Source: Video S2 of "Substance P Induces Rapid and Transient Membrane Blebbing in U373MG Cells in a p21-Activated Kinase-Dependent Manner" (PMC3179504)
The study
The authors work with U373MG human astrocytoma cells, which naturally carry the full-length neurokinin 1 receptor (NK1R). They add its natural ligand, the neuropeptide Substance P (SP), and test how receptor signalling and the cytoskeleton relate to cell shape, comparing these cells with HEK293 cells given the receptor.

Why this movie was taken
It is part of the live imaging of tubulin during SP stimulation. U373MG cells express human tubulin fused to GFP (green; it reports where tubulin is). 100 nM SP is added to the well during time-lapse imaging on a spinning disk confocal microscope. Left panel: transmitted light (DIC), showing cell outline and surface. Right panel: confocal tubulin-GFP fluorescence of the same field. There are 21 frames; no clock or scale bar is visible in the frames supplied, and the frame interval and the exact frame of SP addition are not stated.

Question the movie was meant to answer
Does the shape or surface of the cell change after SP is added, when and where, does any change last, and how is the tubulin signal distributed meanwhile?

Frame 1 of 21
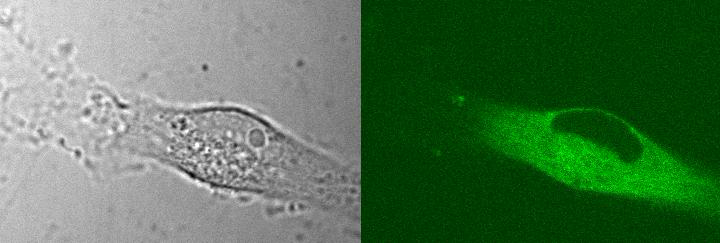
This U373MG astrocytoma cell lies stretched between two tapering processes, a shape set by the balance between adhesion to the substrate, a contractile actomyosin cortex under the membrane and microtubules supporting the long axis. Its surface carries NK1R, a G-protein-coupled receptor. In other work, Substance P binding drives Gq signalling and calcium release, and NK1R can also activate Rho and ROCK, which raise myosin contractility. The experiment asks whether that signalling reshapes the cell, and whether tubulin moves with the membrane.

At this point the cell appears spread and unrounded: the margins of its body are mostly smooth in transmitted light, with no obvious blebs along the body. A few small rounded bodies sit near the lower margin and along the fainter process, and I cannot tell whether they belong to this cell. The nucleus, with a prominent round nucleolus, lies against one side, leaving only a thin cytoplasmic rim there, while granular organelles crowd the other side. Tubulin-GFP fills the cytoplasm and is excluded from the nucleus. Individual microtubules are not resolved, so the signal probably mixes free dimer with polymer. SP timing is unstated, so I take this as a probable baseline.

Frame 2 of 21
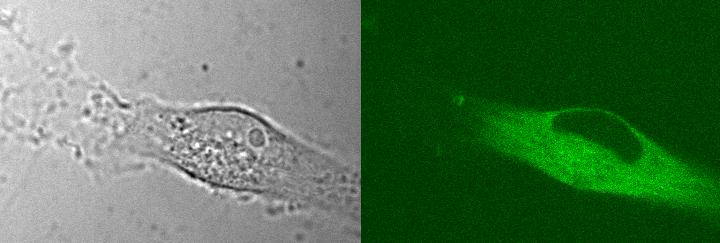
The cell holds its shape over this interval: adhesion, cortical tension and the internal cytoskeleton remain in balance, and no bleb or retraction appears along the body. Both margins keep the same smooth curve, and the nucleus and its nucleolus stay where they were, so no new contractile force is visibly deforming the cell. Within the cytoplasm the granular organelles have rearranged slightly, which is probably ordinary motor-driven and thermal jostling in a living cell.

Tubulin-GFP is still spread through the cytoplasm, kept out of the nucleus and continuous through the thin rim beside it, with no visible redistribution; the fine speckle differences are within noise. Either SP has not yet been added, or its signalling has not yet reached the cortex strongly enough to change shape. The frames cannot separate these, but the steadiness makes this a useful reference for later changes.

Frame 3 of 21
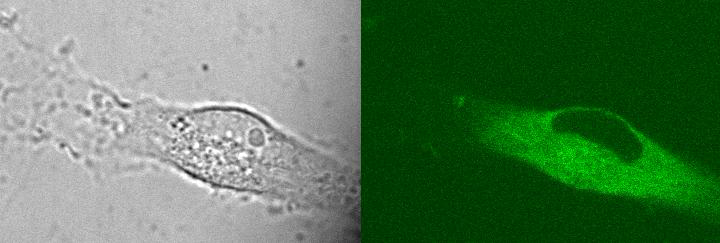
The cell still holds its resting balance of cortical tension and adhesion. The membrane over the nucleus keeps the same smooth arc, the nucleolus stays in place, and no bleb or retraction appears along the body. The transmitted light does step abruptly here, brightening overall while a shadow falls beside the brighter process, but fixed specks stay equally sharp, so this is illumination rather than the surface or nucleus remodelling. Such a step could mark SP entering the well: in the study's companion recording of U373MG cells, brightness jumps in some panels as SP is added. That is a guess, because nothing in this frame labels the addition.

Tubulin-GFP remains distributed through the cytoplasm and the thin perinuclear rim and excluded from the nucleus, so tubulin has not visibly moved toward any part of the cortex. If SP has just arrived, receptor signalling has not yet raised cortical tension enough to deform the cell; without the frame interval or a marked addition, I cannot tell that lag from an unstimulated cell.

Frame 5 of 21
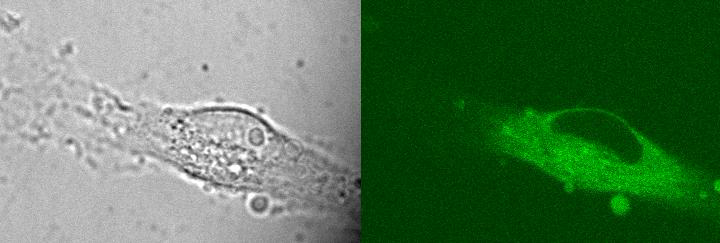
The cell has started to bleb. Its cortex held through frame 4, then by frame 5 rounded protrusions had appeared at several separate sites: a large one and a smaller one along the margin opposite the nucleus, one at the shoulder beside the nucleus, faint bumps over the nucleus and others along the process beyond it. Because they appear together and far apart, a cell-wide rise in actomyosin tension is more likely than one local tear. This fits SP acting through NK1R and ROCK: in the study's companion U373MG recording, SP-treated cells bleb within about 15 seconds, whereas cells given an NK1R antagonist or a ROCK inhibitor do not show that burst.

Tubulin-GFP fills the large bleb about as brightly as the cell body, so cytoplasm has probably been pushed in under pressure, carrying soluble tubulin. In the same interval it drops by about a quarter in both tapering processes, while the body beside the nucleus barely changes. So sudden and local a loss is not bleaching; the processes probably thin or lift as contraction draws on them, though local microtubule loss cannot be excluded. The nucleus keeps its shape and the cell remains elongated, so contraction has not rounded it.

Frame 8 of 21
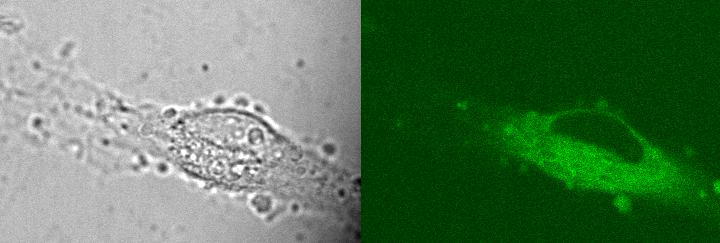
Blebbing has spread to most of the cell's visible margin, so the cortex is now yielding at many independent sites. The membrane over the nucleus carries two distinct blebs by frame 6 and three by frame 8. Another bleb swells on the brighter process beyond the nucleus, and more dot the fainter process. This staggered recruitment fits sustained, cell-wide actomyosin tension, probably driven by NK1R signalling, with each bleb opening where membrane–cortex attachment is weakest.

The oldest large bleb behaves differently: it is slightly bigger at frame 6, then by frame 8 is smaller with an uneven outline, and the small bleb near it has also shortened. In other cells, blebs retract when actin and myosin reassemble beneath their membrane, a likely explanation here.

Tubulin-GFP appears faintly in several new blebs, perhaps because they are small or partly out of the confocal plane. It keeps falling in both tapering processes, to roughly 40–45% below its level before blebbing, while the body beside the nucleus loses only a few per cent. The processes are therefore probably still thinning or lifting under contraction, so the response is not confined to the surface, even though the main pool and elongated outline persist.

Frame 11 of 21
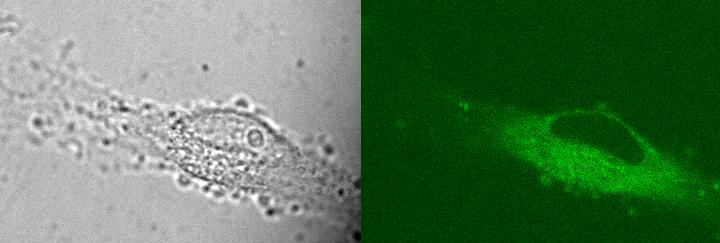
The cell has entered sustained bleb turnover: old blebs shrink while new ones open, so contractile pressure probably persists even as the cortex repairs itself locally. Along the margin opposite the nucleus, a new bleb appears by frame 9, another farther toward the fainter process by frame 10, and a row of small ones by frame 11. Over the nucleus, the central bleb persists while its neighbours shrink. Each new bleb appears within one frame interval, whereas the old large one declines over several. In other cells a bleb expands in about 10–30 seconds and retracts over 1–2 minutes as a new cortex forms inside it (PMC4632591).

Tubulin-GFP enters the new blebs as they form, probably as soluble tubulin carried by cytoplasm. It fades from the old large bleb until almost gone by frame 10, although a smaller body remains in transmitted light; the spot still bright nearby belongs to a small neighbouring bleb. Signal in both processes has stopped falling and stays low. The nucleus begins to change too: its end toward the fainter process extends farther into the cytoplasm, so forces are probably reaching the cell interior as well as its surface.

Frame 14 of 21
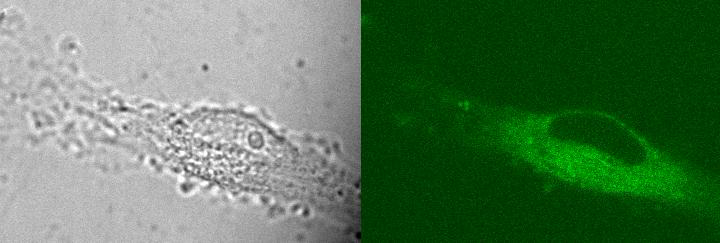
The cell has shifted toward bleb retraction around its body, with fewer new blebs opening to replace those that shrink. The bleb over the nucleus dwindles through frames 12–13 and is flattened by frame 14, leaving a low, uneven margin. The row opposite the nucleus also shortens. One site near the fainter process is an exception: its bleb shrinks, then a larger one stands there at frame 13, bulging farther out. This is either the same bleb re-swelling or a second one from the same weak patch. Another small bleb starts beside it by frame 14, and on the fainter process a compact dark bleb spreads into a wider, paler patch, so pressure has not gone. Probably actomyosin is rebuilding beneath the blebs while contractile drive eases or membrane–cortex attachment strengthens; the frames cannot separate these.

Tubulin-GFP fades from most marginal blebs, stays faint even in the large bleb of frame 13, and leaves a smooth rim over the nucleus; cytoplasm has probably returned to the body, though some blebs may lie outside the confocal plane. The main tubulin pool and elongated shape persist. The nucleolus starts to draw away from the overlying margin, suggesting that the nucleus is being moved.

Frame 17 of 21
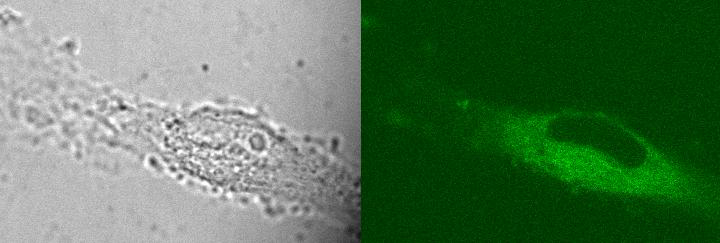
The cell is still blebbing, but the events are now smaller and more local, so cortical repair and residual contractile pressure appear to be near balance. Opposite the nucleus, the most prominent bleb shrinks by frame 15 as the small one closer to the fainter process swells; that bleb is still swollen at frame 16, then compact by frame 17. Along the brighter process, the earlier round bleb has given way to an angular lobe with dark knobs at its edge, so membrane there stays displaced outward instead of retracting flush. Over the nucleus, the margin lifts again into low bumps at frames 16–17.

The nucleus now visibly moves inward. Its nucleolus shifts away from the overlying margin, its border on the granular side advances into the cytoplasm, and a second contour, probably the nuclear envelope, separates beneath the cell margin. Fixed specks stay put, so this is not stage drift. Uneven actomyosin tension may be pushing or rotating the nucleus.

Tubulin-GFP enters the swelling bleb at frame 15 and is fainter there by frame 17. The main pool and elongated body persist, so the change is a knobbly surface and a displaced nucleus rather than rounding.

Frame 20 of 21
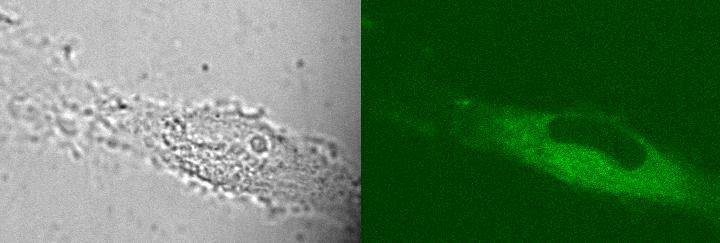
The cell remains in low-amplitude blebbing, with small surface events continuing but no new large bleb and no return to the smooth resting margin. The bleb opposite the nucleus, near the fainter process, shrinks further over frames 18–20, and a rounded protrusion on that process becomes narrower. Over the nucleus, the low bumps persist and make the edge more scalloped by frames 19–20. Residual actomyosin tension is probably still lifting weak cortical sites while repair limits each one, though incompletely retracted membrane could also keep the surface rough.

The nucleus stays displaced inward, with its nucleolus about a third of its own diameter farther from the margin than at the start. Its granular side is now more indented, so it has probably bent as well as moved.

Tubulin-GFP briefly marks a small protrusion opposite the nucleus at frame 18, which is much less distinct by frame 19, consistent with soluble tubulin following cytoplasm out and back. The rim over the nucleus becomes fainter, perhaps as cytoplasm there thins or leaves the focal plane. Signal in the fainter process holds steady or rises slightly while the body slowly dims, so some cytoplasm may have returned to that process. The main pool stays beside the nucleus and the body stays elongated.

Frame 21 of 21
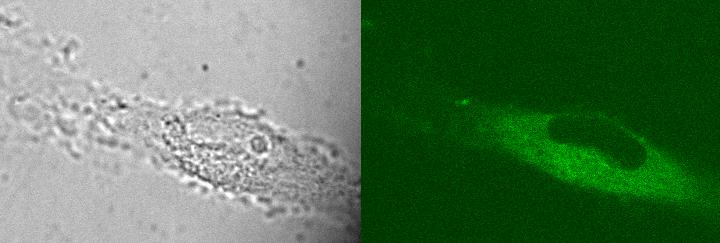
The cell ends the movie still in low-amplitude blebbing, with neither recovery of its smooth margin nor rounding. Over this last interval the scalloped edge over the nucleus and the knobs opposite it persist. On the fainter process, one protrusion looks broader and lumpier while another on the opposite edge becomes indistinct. Such small, opposing changes suggest that cortical tension and repair still nearly balance, though one frame cannot separate renewed swelling from a slight focus shift. The nucleus keeps its inward position.

Tubulin-GFP shows no clear redistribution in this step: its main pool stays beside the nucleus, the thin rim persists, and both processes remain well below their starting brightness.

Across the movie, shape change begins at frame 5, spreads over most of the margin, then subsides into lasting roughness. Tubulin enters some blebs, probably carried by cytoplasm, and falls abruptly in both processes as blebbing starts, while the main pool does not collapse. The nucleus later shifts inward. All this fits SP-driven actomyosin contraction, but without a marked addition time, an actin or myosin marker, or resolved microtubules, neither the cause nor microtubule stability is established by this cell alone.

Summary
A U373MG cell keeps its elongated shape through a balance of substrate adhesion, cortical tension and internal support. Through frame 4 that balance holds, with a smooth body margin. By frame 5 the cortex yields at several distant sites, and by frame 8 blebs occupy most of the visible margin. Such widespread onset suggests a cell-wide rise in actomyosin tension, probably through NK1R and ROCK, with pressure pushing cytoplasm outward where the cortex is weak.

Bleb turnover dominates around frames 8–11: new blebs appear within one interval, while the oldest large bleb shrinks over several. From frames 12–14 retraction prevails, although one site bulges again at frame 13. Smaller events continue through frames 15–20, and the surface is still knobbly at frame 21. Meanwhile the nucleus shifts inward, away from the margin that covered it.

Tubulin-GFP enters some blebs and fades from them, probably as soluble tubulin moving with cytoplasm. It drops abruptly in both tapering processes as blebbing begins. Its main pool stays in the cell body, and the cell does not round.

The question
The movie answers this partly. It shows clearly that the surface changes: the margin is smooth in frames 1–4, blebs appear at frame 5, spread by frame 8 and remain active at frame 11. Blebbing then weakens, but roughness lasts through frame 21, the end of the recording. The elongated body persists.

Tubulin-GFP remains mainly cytoplasmic and outside the nucleus, entering some blebs (clearest at frames 5 and 11). The one marked redistribution is its loss from both processes, about a quarter between frames 4 and 5 and roughly 40–45% by frame 9. Microtubules are not resolved, so their stability is unknown.

The SP addition frame and frame interval are unstated; an illumination step at frame 3 may mark the addition, but that is a guess. This movie has no unstimulated control, so causation and latency cannot be established from it. The study's companion recording supports the receptor reading: SP-treated U373MG cells bleb within about 15 seconds, while cells given an NK1R antagonist, a ROCK inhibitor or an MLCK inhibitor lack that burst. Blebs still form with a PLC inhibitor, which argues against calcium release as the main route, in line with the calcium independence reported earlier for SP-induced blebbing (PMC3443220).

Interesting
First, both processes lose tubulin signal in the very interval when blebs appear, while the body barely changes and fixed specks stay in focus. Contraction may draw cytoplasm toward the body or lift the processes; in another companion recording a U373MG cell withdraws its process within seconds of SP. I am confident of the drop, not of its cause. A volume marker and z-stacks, with and without a ROCK inhibitor, would separate thinning from lifting or microtubule loss.

Second, the nucleus moves inward. Its end toward the fainter process extends into the cytoplasm from about frame 8, and from about frame 13 to 19 the nucleolus moves away from the margin by about a third of its diameter, while fixed specks stay put. The tubulin-free outline shifts and becomes more indented too, so this is more than a nucleolus drifting inside the nucleus. Contraction may push or rotate it; a nuclear marker with and without myosin inhibition would test that.

Third, tubulin-GFP in the cell body dims steadily from the first frames, by roughly a quarter to two fifths depending on place. A decline that starts before blebbing is probably photobleaching, with thinning or slight focus change as possible additions. Vehicle controls under the same illumination and a microtubule-binding reporter would separate these from depolymerization.

